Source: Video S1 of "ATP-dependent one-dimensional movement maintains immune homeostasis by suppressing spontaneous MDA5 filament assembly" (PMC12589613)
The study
The authors use single-molecule fluorescence (prism-based TIRF) microscopy with purified proteins, outside cells, to watch how the human viral-RNA sensor MDA5 behaves on double-stranded RNA (dsRNA), and how ATP and the related protein LGP2 affect it.

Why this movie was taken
It is a basic observation of wild-type MDA5 with ATP, without LGP2. An 11.6-kb dsRNA is stretched and tied at both ends to a passivated slide (average stretched length about 2.5 µm). Cy3-labelled MDA5 (3 nM for this type of experiment) is added with 2 mM ATP at 23 °C and filmed without flow. Two channels are merged: MDA5 is green, dsRNA is red (SYBR Gold, stained after the live recording, so red marks position only). Single panel. Standard imaging was one frame per 5 s; the printed clock runs 00:00 to 08:15, labelled "sec" but apparently minutes:seconds (100 frames). Scale bar 500 nm.

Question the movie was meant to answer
Does MDA5 associate with the dsRNA when ATP is present, and if so where is it and what does it do over time?

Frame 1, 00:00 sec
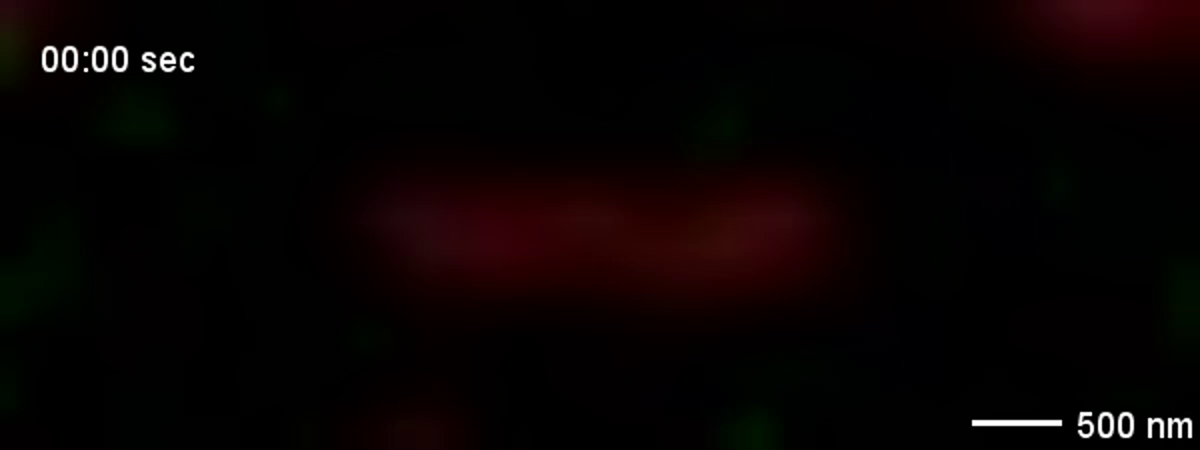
MDA5 is a cytoplasmic sensor of long viral dsRNA. From other work, its helicase and C-terminal domains wrap the duplex stem, as an open horseshoe in crystals on short dsRNA (PMC4885022) and as a closed ring in filaments (PMC6310684). Neighbouring molecules stack into filaments that bring their CARD domains together to trigger MAVS and interferon signalling. MDA5 is also an ATPase. Hydrolysis has been linked to its release from RNA, which helps it discriminate against short self duplexes, and more recently to movement along the duplex. Here purified Cy3-MDA5 at 3 nM meets one 11.6-kb dsRNA with 2 mM ATP and no LGP2, so the movie tests whether MDA5 can load unaided, and whether it then stays put, moves, spreads into a filament or falls off.

At the start the RNA is essentially bare. The tethered duplex spans roughly 2.5 µm, matching one stretched molecule, and carries no distinct Cy3 spot; any hint of signal on its body is too weak to call binding. The faint Cy3 patches lie mostly off the RNA, probably background or MDA5 stuck weakly to the slide. Because SYBR Gold was added after recording, the RNA signal marks only where the track lies, not its state at this moment. Parts of other RNAs appear at the field's edges.

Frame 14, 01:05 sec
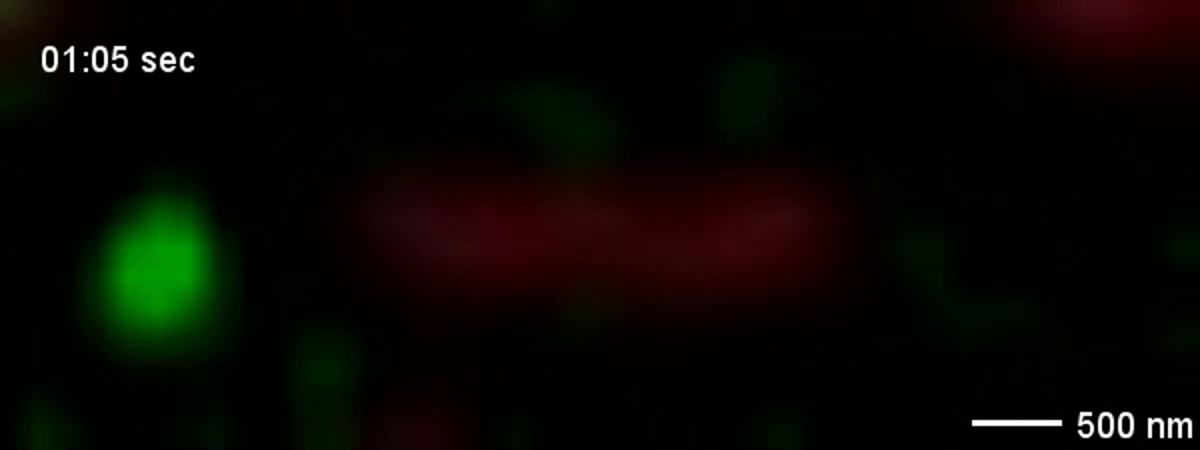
MDA5 reaches the surface during this first minute but does not settle on the dsRNA. At 00:10 a bright Cy3-MDA5 spot sits just past one end of the duplex, its edge touching the RNA tip, and it is gone by 00:15. At 00:50 a dimmer spot appears beyond the opposite end, over 1 µm from the RNA, is absent at 00:55, and at 01:05 a brighter one occupies the same place to within about 50 nm. That is too far for binding to this duplex, so it is probably a spot on the slide where MDA5 can lodge. The 00:10 spot could be a short-lived encounter with the RNA end, but its centre lies about 0.4 µm outside the track, so a chance landing fits better. Nothing shows one molecule travelling between the two places.

Along the duplex, weak Cy3 signal near the middle around 00:15–00:30 is no stronger than background flicker. At 3 nM, stable loading is therefore not immediate. Either productive encounters are rare, or MDA5 lets go within the 5 s between frames; whether ATP hydrolysis speeds that release cannot be told without a no-ATP comparison.

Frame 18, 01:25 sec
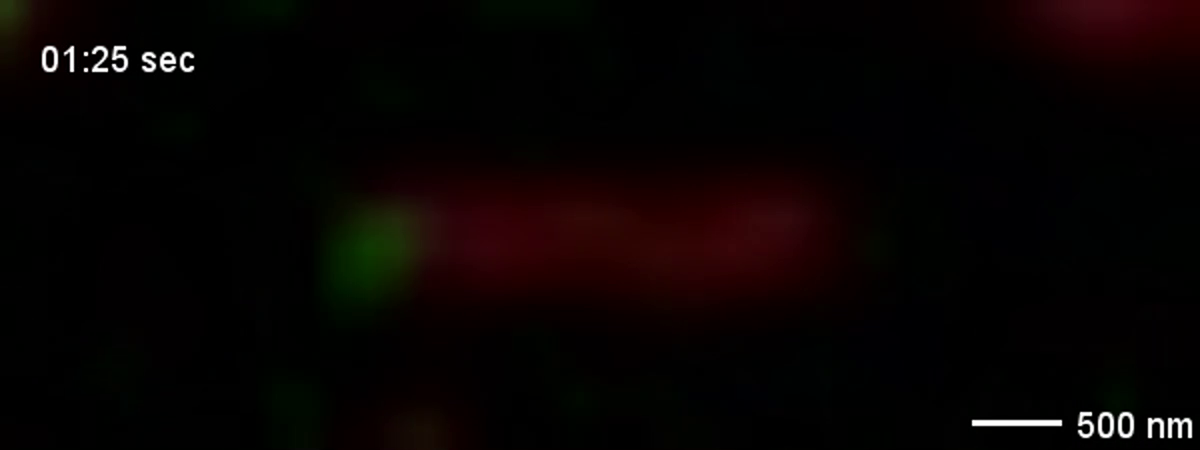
MDA5 now makes its first plausible contact with this dsRNA. At 01:25 a Cy3-MDA5 spot overlaps the tip of the duplex, where the RNA was bare 5 s earlier. A single frame cannot yet separate loading from a brief touch or a chance landing beside the tether.

The molecule or small cluster at the off-RNA site held its place from 01:05 through 01:20 and was gone by 01:25. Holding still and then vanishing in one step, at a place MDA5 had also visited at 00:50, fits protein lodged at a sticky slide site that lets go or bleaches.

Its loss coincides with the new spot about 1.2 µm away, so release and recapture by the RNA end is possible. The new spot is clearly dimmer, however, and no intermediate position was caught, so an independent arrival from solution fits as well. The rest of the duplex stays bare, with no sign of a filament. If MDA5 has engaged the duplex, the spot should persist or move inward along the track.

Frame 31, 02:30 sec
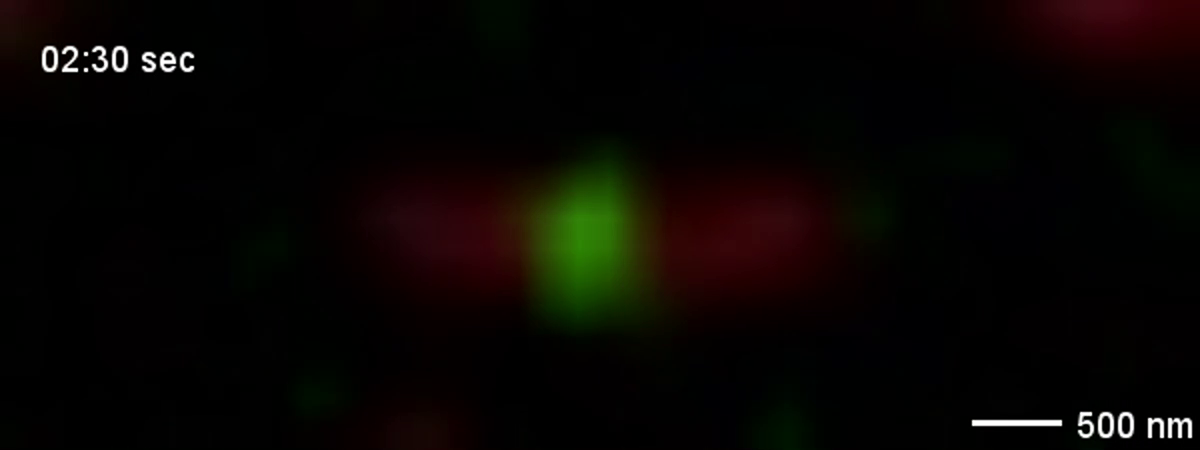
MDA5 has now loaded onto the body of the duplex and stayed there. The spot at the RNA tip was gone by 01:30 without moving inward, so it was a brief touch or a chance landing. The slide site was visited once more, at 01:40, while the track stayed essentially bare through 02:15. By 02:20 a bright Cy3-MDA5 spot sits close to the middle of the RNA, and it is still there at 02:25 and 02:30.

This position fits direct internal binding. From other work, the duplex can pass right through MDA5 (PMC4885022), so it needs no free end, whereas RIG-I binds internal dsRNA only very weakly (PMC10783506). Entry at an end followed by fast sliding would have to be complete within 5 s and is less likely.

The spot is brighter than the earlier end contact but no brighter than the MDA5 held on the slide at 01:05, so it need not contain many molecules; uncalibrated brightness cannot count them. It remains compact, with no filament spreading along the RNA. Its shift of about 30 nm along the RNA since 02:20 is too small to call translocation, and it wobbles at least as much across the track.

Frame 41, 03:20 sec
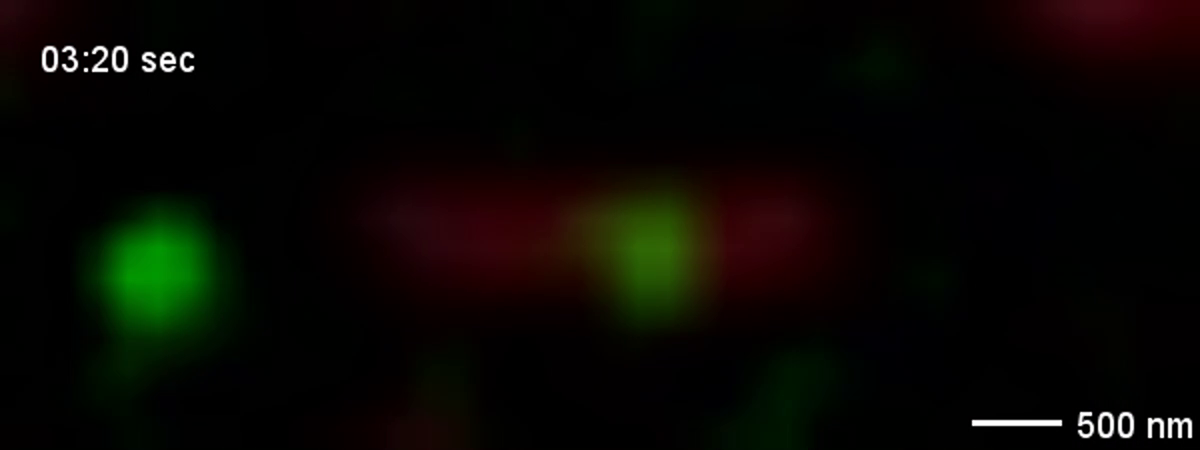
MDA5 now appears to move along the duplex. The Cy3-MDA5 spot shifts from near the middle toward one end by about 350 nm in 50 s, never clearly stepping back, though its pace is uneven. With 11.6 kb spread over 2.5 µm, that averages about 7 nm/s, or roughly 33 bp/s.

A one-way shift favours ATP-driven translocation over random sliding, which should also reverse. In other work, ATP hydrolysis drives the relative LGP2 along dsRNA (PMC10783506), and assembled MDA5 can use it to unwind and compact dsRNA (PMC13036495); this movie reports position only, so it cannot show whether the strands separate. One short run cannot exclude biased-looking diffusion.

MDA5 stays compact as it goes, leaving at most a faint trailing signal, so it seems to move as a unit rather than extend a filament. Its signal is weaker by 03:20, but a similar dip at 03:00–03:05 recovered, so loss of subunits is not established. MDA5 also reappears off the RNA at 03:20, within about 10 nm of the slide site occupied from 01:05 to 01:20. If the site is fixed, the stage has not drifted appreciably, so drift does not explain the run.

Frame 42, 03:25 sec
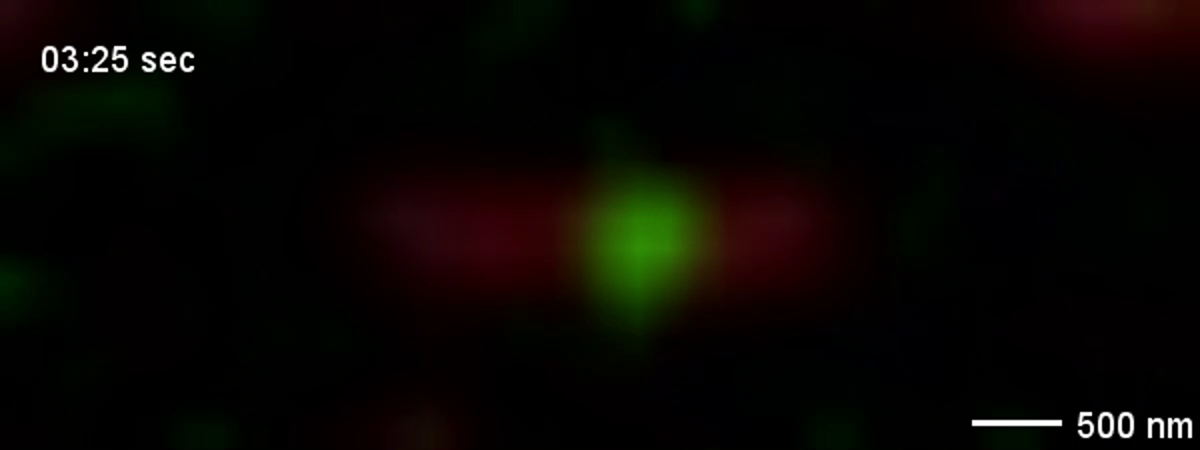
MDA5 stays on the duplex through this interval, while the off-RNA molecule or cluster is gone within one 5 s step. The Cy3 signal on the RNA recovers to clearly brighter than at 03:20, so the earlier dimming was not a lasting loss of subunits. Dye blinking, or small changes in height within the TIRF field as the tether fluctuates, could explain the dip. A new MDA5 joining is possible but not needed.

The spot's centre moves about 40 nm back along the track, and slightly more across it. Shifts across the track cannot be translocation, so this sets the scale of tether motion and localization error. MDA5 therefore made no measurable progress here, which neither supports nor rules out the slow directed movement proposed earlier.

The off-RNA MDA5 was bound too briefly to call firmly stuck; it let go or bleached. Nothing links its loss to the brighter spot, over 2.5 µm away. MDA5 on the RNA remains compact, with no filament.

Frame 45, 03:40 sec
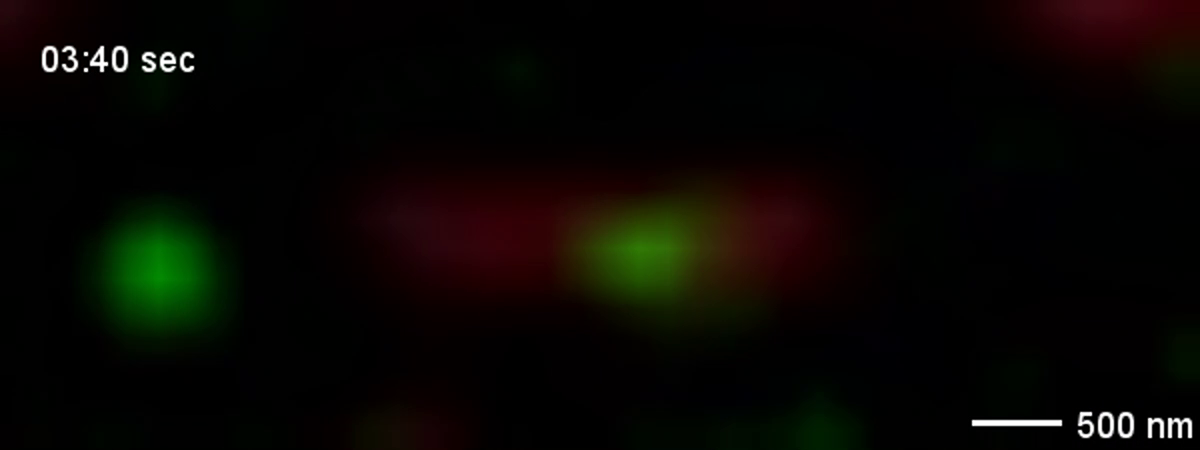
MDA5 stays on the duplex but pauses: its signal moves no more than about 20 nm along the track over 15 s, where the earlier average pace would have carried it about 100 nm. A motor stalling between runs and a diffusing protein that happens to linger both fit, so this weakens the case for steady translocation without ruling it out; part of the apparent stall is also that the 03:20 position lay unusually far forward.

The Cy3-MDA5 signal also dims and stretches, with a faint shoulder reaching roughly 300 nm further toward the nearer RNA end. A second MDA5 nearby, part of the cluster moving ahead, or tether motion during exposure could produce this. It is too weak and uneven to call filament growth.

Off the RNA, MDA5 appears at 03:30, is absent at 03:35 and returns brighter at 03:40, each time at the slide site used at 03:20 and in the first two minutes. The long empty gaps and changing brightness fit repeated docking at one sticky place better than a single blinking molecule.

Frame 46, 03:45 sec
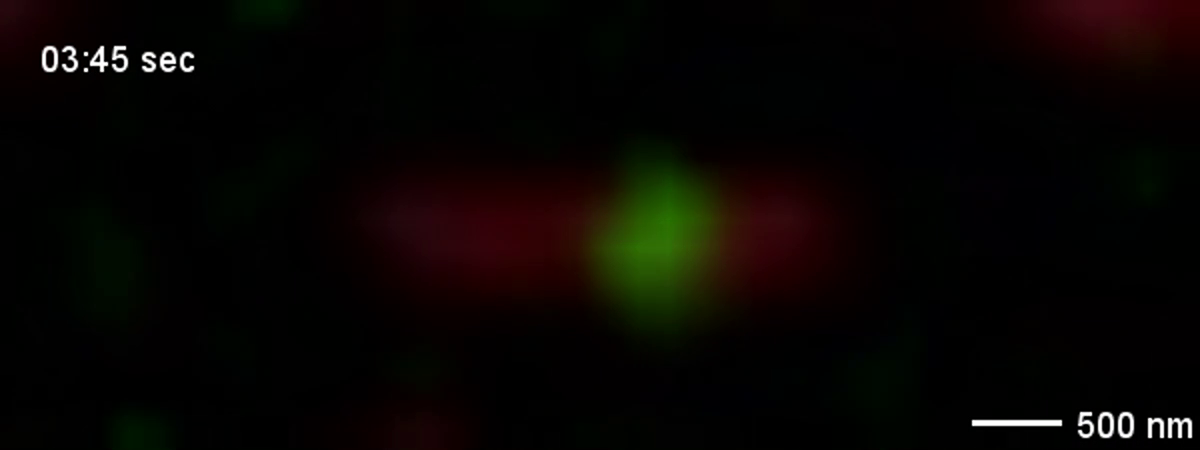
MDA5 keeps its hold on the duplex, now about 85 s after it was first seen there, and draws back into one compact spot. The faint shoulder toward the nearer RNA end is gone, so it was not the start of a lasting filament. A second MDA5 that bound only briefly, or tether motion during the exposure, remains possible. The spot's centre lies roughly 55 nm further toward that end. This is in the direction of the earlier run, but the same step carries it even further, about 85 nm, across the track, and the spot is stretched that way, as a fluctuating tether would produce. It therefore hints at most that movement has resumed.

Off the RNA, MDA5 disappears again within one 5 s step. This repeated on–off signal still fits blinking or brief docking at a sticky site on the slide. The steadier Cy3 signal on the dsRNA suggests a more stable association there, even with ATP present.

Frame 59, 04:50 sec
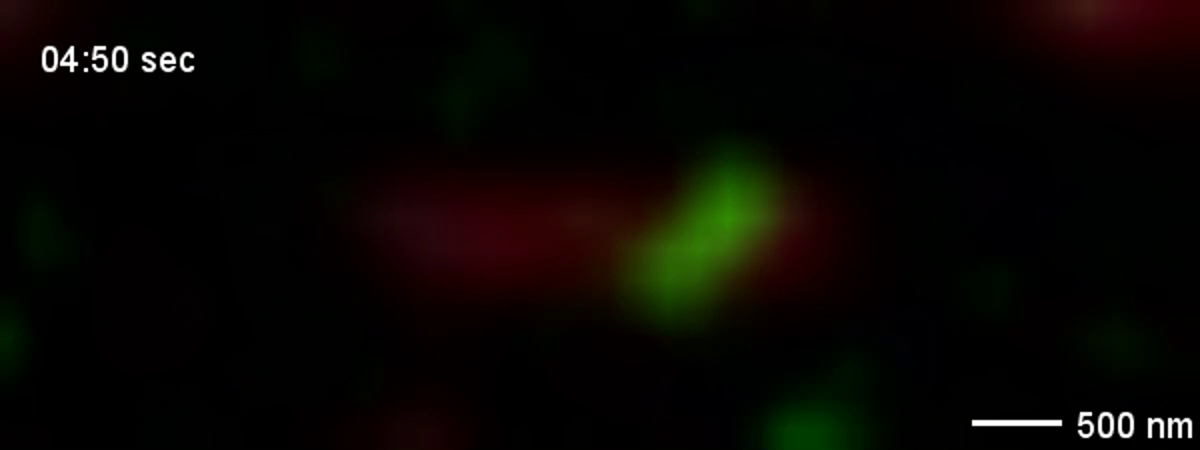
MDA5 keeps working its way toward the nearer end of the duplex: its centre shifts roughly 290 nm in 65 s, about 4.4 nm/s or 20 bp/s. The largest gain comes between 04:05 and 04:20, but it also gains about 50 nm from 04:20 to 04:40 and again by 04:50, so no clear pause stands out above the 25–30 nm scatter. Added to the earlier run, MDA5 has gone about 710 nm one way in 150 s, with only small backsteps. This strengthens slow directed translocation, and ATP would be its likely source of energy. Pure diffusion covering that distance should probably reverse more, although a no-ATP comparison is missing.

Cy3-MDA5 brightens and dims (weakest at 04:20, recovered by 04:30), so no lasting subunit gain or loss shows. At 04:25 and 04:35 dim Cy3 patches appear roughly 0.6–1 µm behind it, over or just beside the RNA, each gone by the next frame. Other MDA5 may thus touch this stretch without staying or building a filament. At 04:50 the signal stretches obliquely across the track, where a filament should extend along the RNA, so a flexing tether or a second MDA5 nearby is more likely.

Beside the RNA, about 1 µm away, MDA5 comes and goes, again fitting brief slide contacts.

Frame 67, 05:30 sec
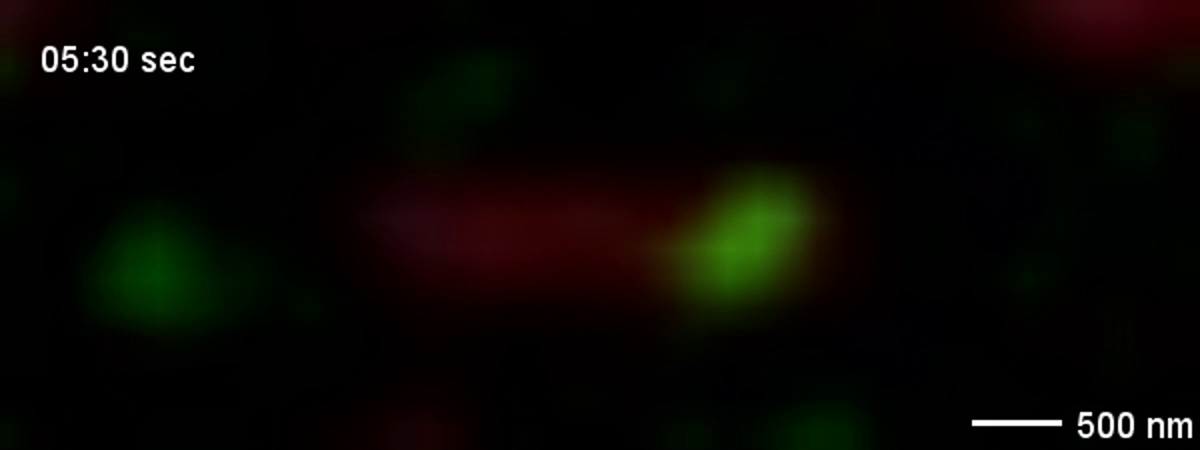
MDA5 continues one way along the duplex, its centre moving about 205 nm closer to the nearer end in 40 s (roughly 5 nm/s, or 24 bp/s). It creeps until about 05:10, gains most of the distance by 05:25, then barely moves, though these changes of pace are only a little above the localization error. Since 02:20 it has covered about 0.9 µm, over 4 kb, without a large reversal. That makes pure diffusion less likely and supports translocation, probably by repeated ATP hydrolysis that advances MDA5 without releasing it.

Cy3-MDA5 dims slightly at 05:30 but within its usual fluctuation, so no subunit loss shows. Weak Cy3 signal behind the spot comes and goes and leaves the RNA bare, so MDA5 is not laying down a lasting filament; brief contacts by other MDA5 molecules are possible. The slanted spot shape recurs in nearly every frame, so a one-off tether movement during exposure cannot explain it.

MDA5 also appears over 1 µm beyond the opposite RNA end at 05:30, at the slide site used since the first minute and within about 10 nm of its 03:20 position. That argues against stage drift as the source of the 0.9-µm run.

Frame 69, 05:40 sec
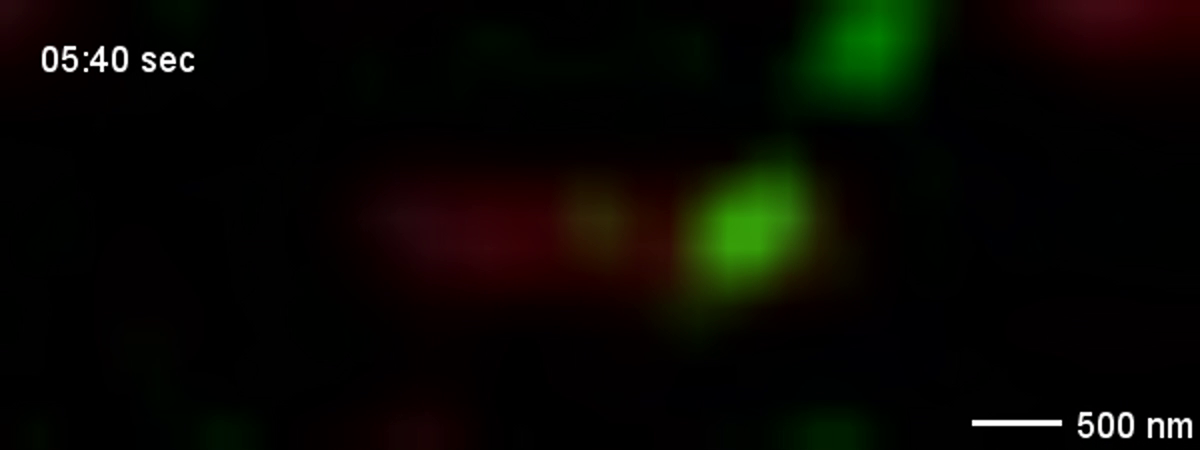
MDA5 holds the duplex roughly 0.5 µm short of the nearer end without measurable progress: its centre edges forward about 45 nm by 05:35 and comes most of the way back by 05:40, within the localization error and tether motion. At its average speed it would gain only about 45 nm in 10 s, so this cannot be told from steady movement, a motor pause or a diffusing protein that lingers, and the case for translocation is unchanged. Cy3-MDA5 is brighter again from 05:35, so the dip at 05:30 was not subunit loss. Its slanted outline rounds up and then returns, as a flexing tether or a close second MDA5 might produce.

A faint, compact Cy3 patch also sits near mid-duplex at 05:40, about 0.8 µm behind. It could be another MDA5 sampling the RNA stem, but it is barely above flicker, and the gap between the two argues against a continuous filament.

Off the RNA, MDA5 beyond the opposite end is gone by 05:35, and another appears about 1 µm beside the track, probably brief slide contacts.

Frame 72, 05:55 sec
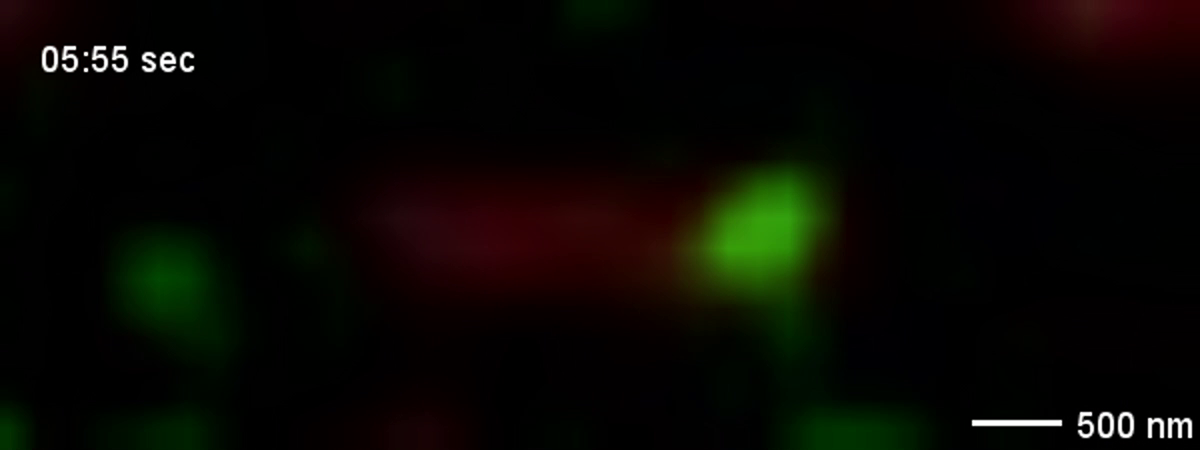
MDA5 creeps forward again, its centre shifting about 65 nm toward the nearer RNA end in 15 s (roughly 4 nm/s, or 20 bp/s). Each 5 s step is within about twice the localization error, but all point the same way and the rate matches its average so far. MDA5 has now stayed on the duplex for over 210 s and covered about 1 µm, so an ATP-driven motor remains the better reading than diffusion. About 0.4 µm of RNA lies ahead; at the end MDA5 might stall, reverse or fall off.

Cy3-MDA5 stays compact and bright. Its core is now at the top of the movie's display range, so a modest gain or loss of subunits could be hidden. Its outline rounds up at 05:50 and slants again by 05:55, fitting a flexing tether.

The faint mid-duplex signal fades at 05:45 and is gone by 05:50. If it was a second MDA5, it sampled the RNA stem only briefly and seeded no filament. Off the RNA, MDA5 again comes and goes.

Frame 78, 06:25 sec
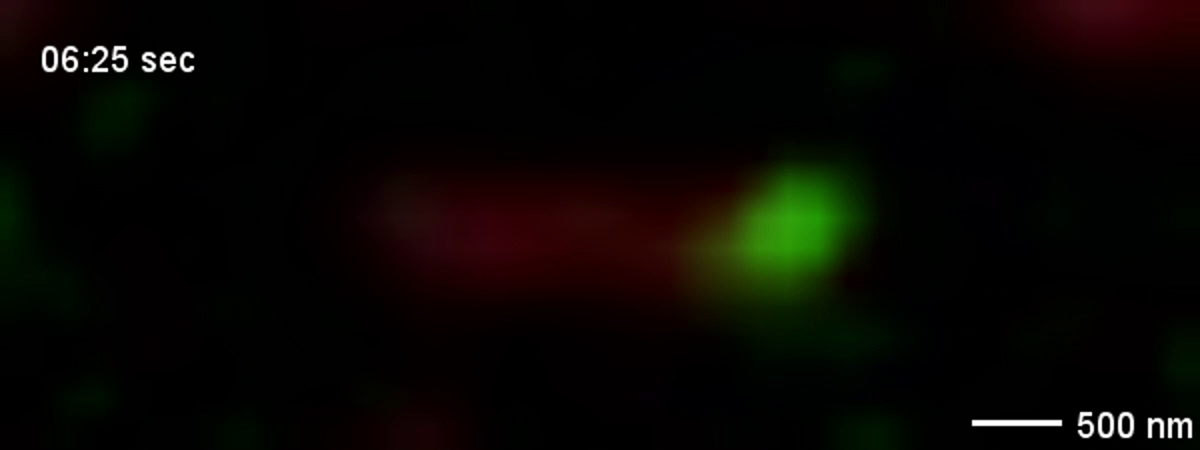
MDA5 keeps advancing and nears the end of the duplex. Its centre moves roughly 155 nm in 30 s, about 5 nm/s or 24 bp/s, with a gain by 06:00, little change to 06:20, then a further shift by 06:25. That last shift is one frame old and partly reflects a more slanted spot. Since 02:20 MDA5 has covered about 1.15 µm (some 5 kb) without a large reversal, which still favours an ATP-driven motor. About 0.2 µm of RNA remains, near the resolution limit, so reaching the very end cannot yet be judged.

MDA5 also wobbles less as it goes: its scatter across the track has halved, from about 45 nm before 03:45 to about 24 nm since 05:20, while its signal has become about a third brighter or more. Both fit protein riding the RNA toward an anchor, where the tether swings less and probably sits deeper in the TIRF field. The brightening therefore need not mean added subunits, and the spot stays compact with no filament.

MDA5 at the slide site vanishes by 06:00, reappears at 06:20, and is gone again by 06:25. At 06:20 it lies only about 45 nm from its 05:30 position, so drift could account for little of the 1.15-µm run.

